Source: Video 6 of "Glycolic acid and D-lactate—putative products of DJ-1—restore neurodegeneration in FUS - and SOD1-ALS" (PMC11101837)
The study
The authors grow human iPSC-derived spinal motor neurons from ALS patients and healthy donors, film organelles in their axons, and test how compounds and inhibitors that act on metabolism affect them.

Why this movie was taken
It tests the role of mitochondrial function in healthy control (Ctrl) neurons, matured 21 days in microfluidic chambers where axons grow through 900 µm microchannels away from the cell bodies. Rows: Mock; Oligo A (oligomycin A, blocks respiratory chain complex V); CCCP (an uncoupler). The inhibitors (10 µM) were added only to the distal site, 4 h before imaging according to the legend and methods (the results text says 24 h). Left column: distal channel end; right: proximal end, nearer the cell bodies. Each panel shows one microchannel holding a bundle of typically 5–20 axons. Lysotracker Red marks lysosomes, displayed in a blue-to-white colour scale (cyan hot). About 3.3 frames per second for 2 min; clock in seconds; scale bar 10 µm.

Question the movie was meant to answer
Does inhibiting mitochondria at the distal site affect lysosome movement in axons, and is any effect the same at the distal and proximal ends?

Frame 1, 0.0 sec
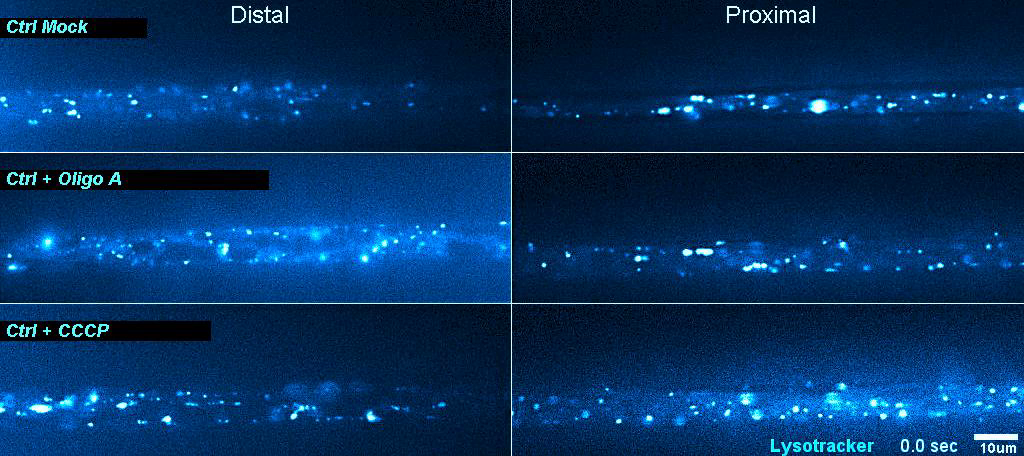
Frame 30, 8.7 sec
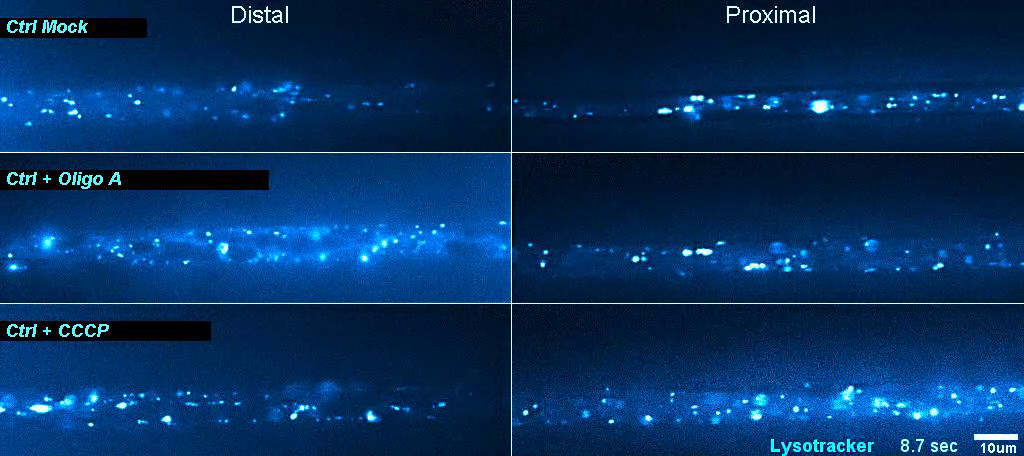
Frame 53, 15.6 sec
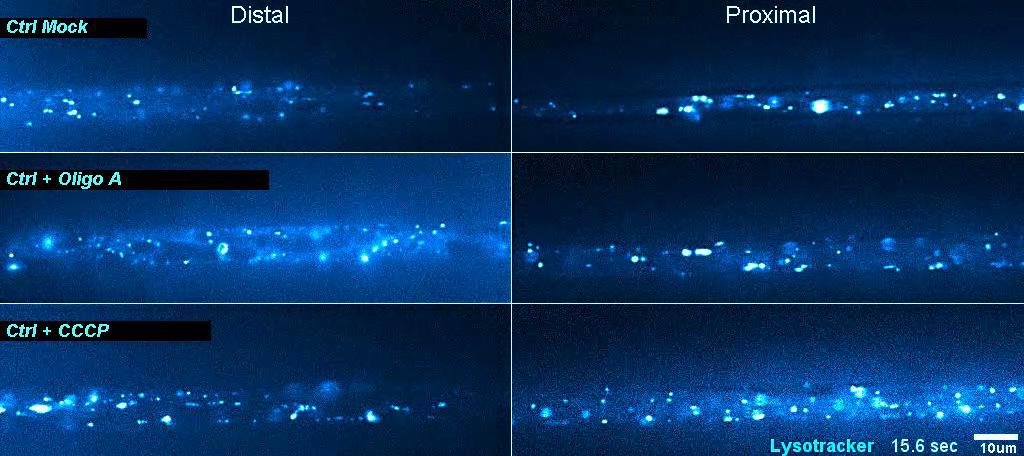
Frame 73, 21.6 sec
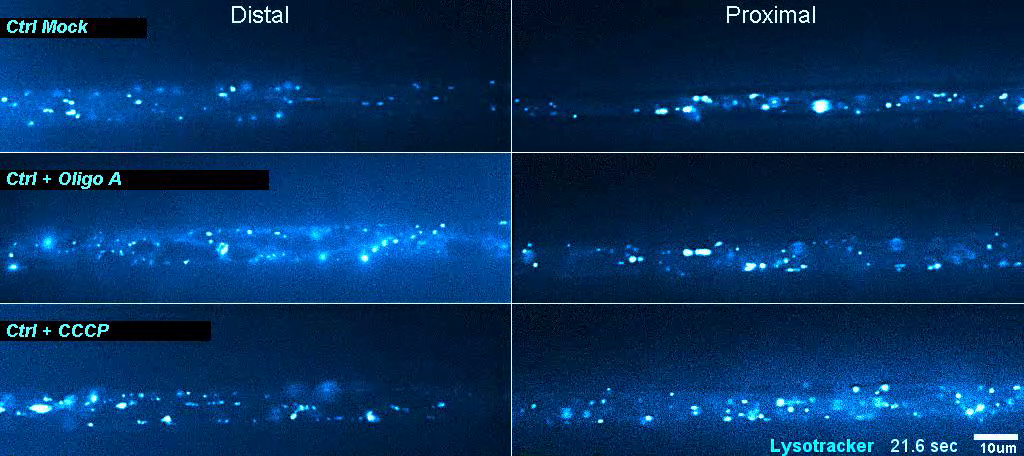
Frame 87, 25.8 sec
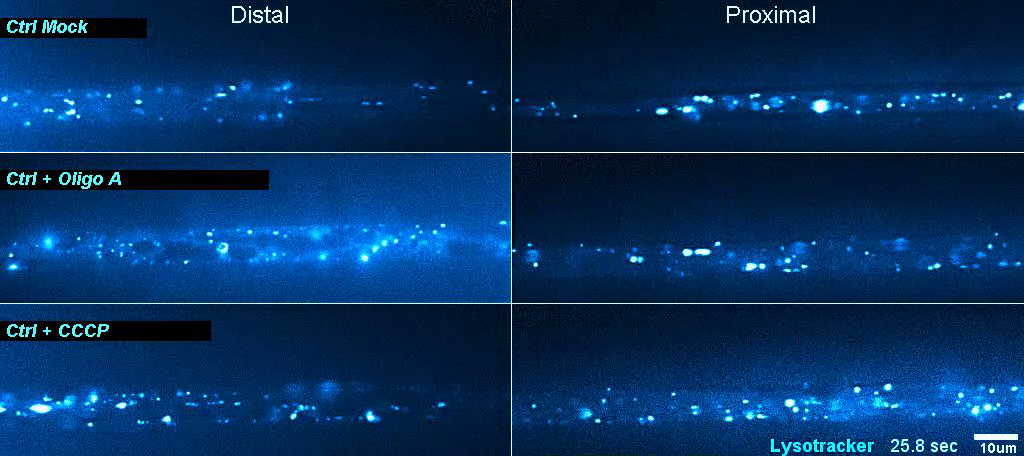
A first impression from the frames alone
Retrograde traffic persists proximally although its presumed distal source has stopped. Frames: both treated proximal bundles send many lysosomes toward the cell-body side for two minutes (about 60-70 long runs each by earlier tracking), while almost nothing moves at the dosed ends. Known: the channel is 900 µm long and the inhibitor had been present for at least 4 h. Inference: at about 2 µm/s, uninterrupted transport would clear the channel in under 10 minutes. Unless organelles pause for most of the time, the current retrograde cargo is unlikely to have left the dosed end before arrest. It may be made or turned round in the undosed shaft, or come from axons that escaped arrest. A boundary where outward cargo stops or reverses should then exist between the two views. The background compares only the two ends and does not say where this cargo comes from.

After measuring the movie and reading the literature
Lysosome traffic continues upstream of stalled axon ends
In both poisoned conditions (2 of 2), lysosomes stand still at the dosed axon ends while those near the cell bodies keep moving mostly one way, which by the authors' convention is homeward; where that traffic starts was not filmed, though an origin in the untreated stretch between is likelier than not.

What would settle the claim cannot be tested here: nobody filmed the middle of the channel, marked where a lysosome came from, or saw when arrest began. What can be seen is solid. In 2 of 2 treated conditions lysosomes stand still at the dosed axon ends and keep moving near the cell bodies: 93 rightward against 26 leftward runs after oligomycin A, 89 against 13 after CCCP, with 1:7 and 0:0 at the dosed ends. Synthetic movers were found in the dosed panels, so the stillness is real. Counts are track fragments from one channel per panel, and shuffled frames still gave 25:7 and 18:13 proximally.

Could the moving cargo have left the dosed end before it stopped? The first reader divided the channel length by run speed, which ignores pauses. With pauses included, transit takes about 92 and 74 minutes, and the estimated stock would drain in 106-181 minutes. Both are below four hours, so supply from undosed axon is likelier than not. Against this, untreated Mock proximal gives about 180 minutes for transit and 388-484 minutes to drain by the same measures. At that pace, or if arrest came late, old cargo could remain.

The 'distal source' is the weakest part. By the group's 2018 convention right is retrograde. Read that way, the untreated distal bundle here moves lysosomes mainly outward, 16:111, while the untreated proximal bundle moves them inward, 53:10. Controls in V10 and V12 run left at both ends, those in V2 right at both ends. Some panels may be mirrored, or net direction may differ between bundles; the movies do not say which.

A still distal end with a moving proximal end recurs in 7 of 9 still-distal pairs in four other movies: FUS lysosomes 5 of 5, drug-treated mitochondria 2 of 2, TDP-43 0 of 2. Direction does not recur as well: counting this movie, 5 of 7 such lysosome pairs run right and 2 run left.

A reversal boundary inside the channel is untested. Left-to-right turns in the proximal views were 3 and 0, against 2 in Mock, and flux did not rise across the view, a test too weak to count.

Fig 3A shows the proximal traffic and its legend calls it physiological; Fig 1 quantifies the same pairing in FUS. The nearest paper opened, from the same group, reports mostly unaltered proximal signatures after four hours of distal oligomycin. New here are only the directional counts and the transit and drain estimates.

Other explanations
1. Old cargo still clearing because arrest came late, pace was slower, or a long-paused pool is being released (0.25). For: onset not filmed; Mock drain 388-484 min. Against: treated transit and drain 73-181 min; most proximal positions turn over in 99 s. 2. Axons that escaped the block or do not reach the dose (0.15). For: 5-20 unresolved axons; some runs in Oligo A distal. Against: CCCP distal 0 runs; authors state all axons have crossed by day 21, asserted, not shown per axon. 3. Direction misread: treated proximal panels mirrored or not retrograde (0.1). For: untreated controls disagree: this movie's Mock distal 16:111, proximal 53:10; V10 5:89 and 0:32; V12 3:8 and 2:10; V2 33:8 and 32:10. Against: the group's 2018 convention is right = proximal/retrograde. If it holds in every panel, the untreated distal bundle moves lysosomes mainly outward, so the presumed distal source is not seen even in Mock. 4. Drift, scaling or tracker blindness (<0.02): excluded by still particles in the same panels and by injection.

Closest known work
Nearest opened: PMC6233479 (Pal 2018, passages): same group, chamber and 4 h distal oligomycin A; distal lysosome motility falls, proximal signature mostly unaltered, and its parameters include a proximal lysosome antero-/retrograde ratio; weak proximal lysosome deviations (Z about 5) read as slight leak. Its figures and tables were not seen. Left as new: CCCP, directional counts in these panels, and the transit and drain estimates. PMC5780468 (Naumann 2018, passages): distal oligomycin or nocodazole gives local arrest; no cargo-source question found. PMC10576257 (passages): untreated human axons, acidic vesicles bidirectional, slight non-significant retrograde bias; no distal block. Not opened, search results only: PMC4865487, mitochondria leaving axon ends never reach the cell body, nearest precedent for retrograde traffic not fed from the tip; PMC11134632, optic-nerve autophagic vesicles 85% of moving ones retrograde, said to form at the tip.

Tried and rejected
Growth of rightward crossings across the proximal view: 13, 13, 9, 13, 8 (Oligo A) and 5, 7, 6, 6, 10 (CCCP), no consistent gain; uniform production along 900 µm would add only about 13% per view, so the test is too weak either way. Decline over the movie: Oligo A none, CCCP 19 to 15, too short and too few to judge. More proximal runs in treated than Mock (93, 89 against 53): not used, axon number per bundle unknown. Background gradients as an orientation cue: inconsistent. V5 mitochondria as a direction cue: Mock distal 34:0 rightward, opposite to lysosomes in Mock distal here, so not usable.

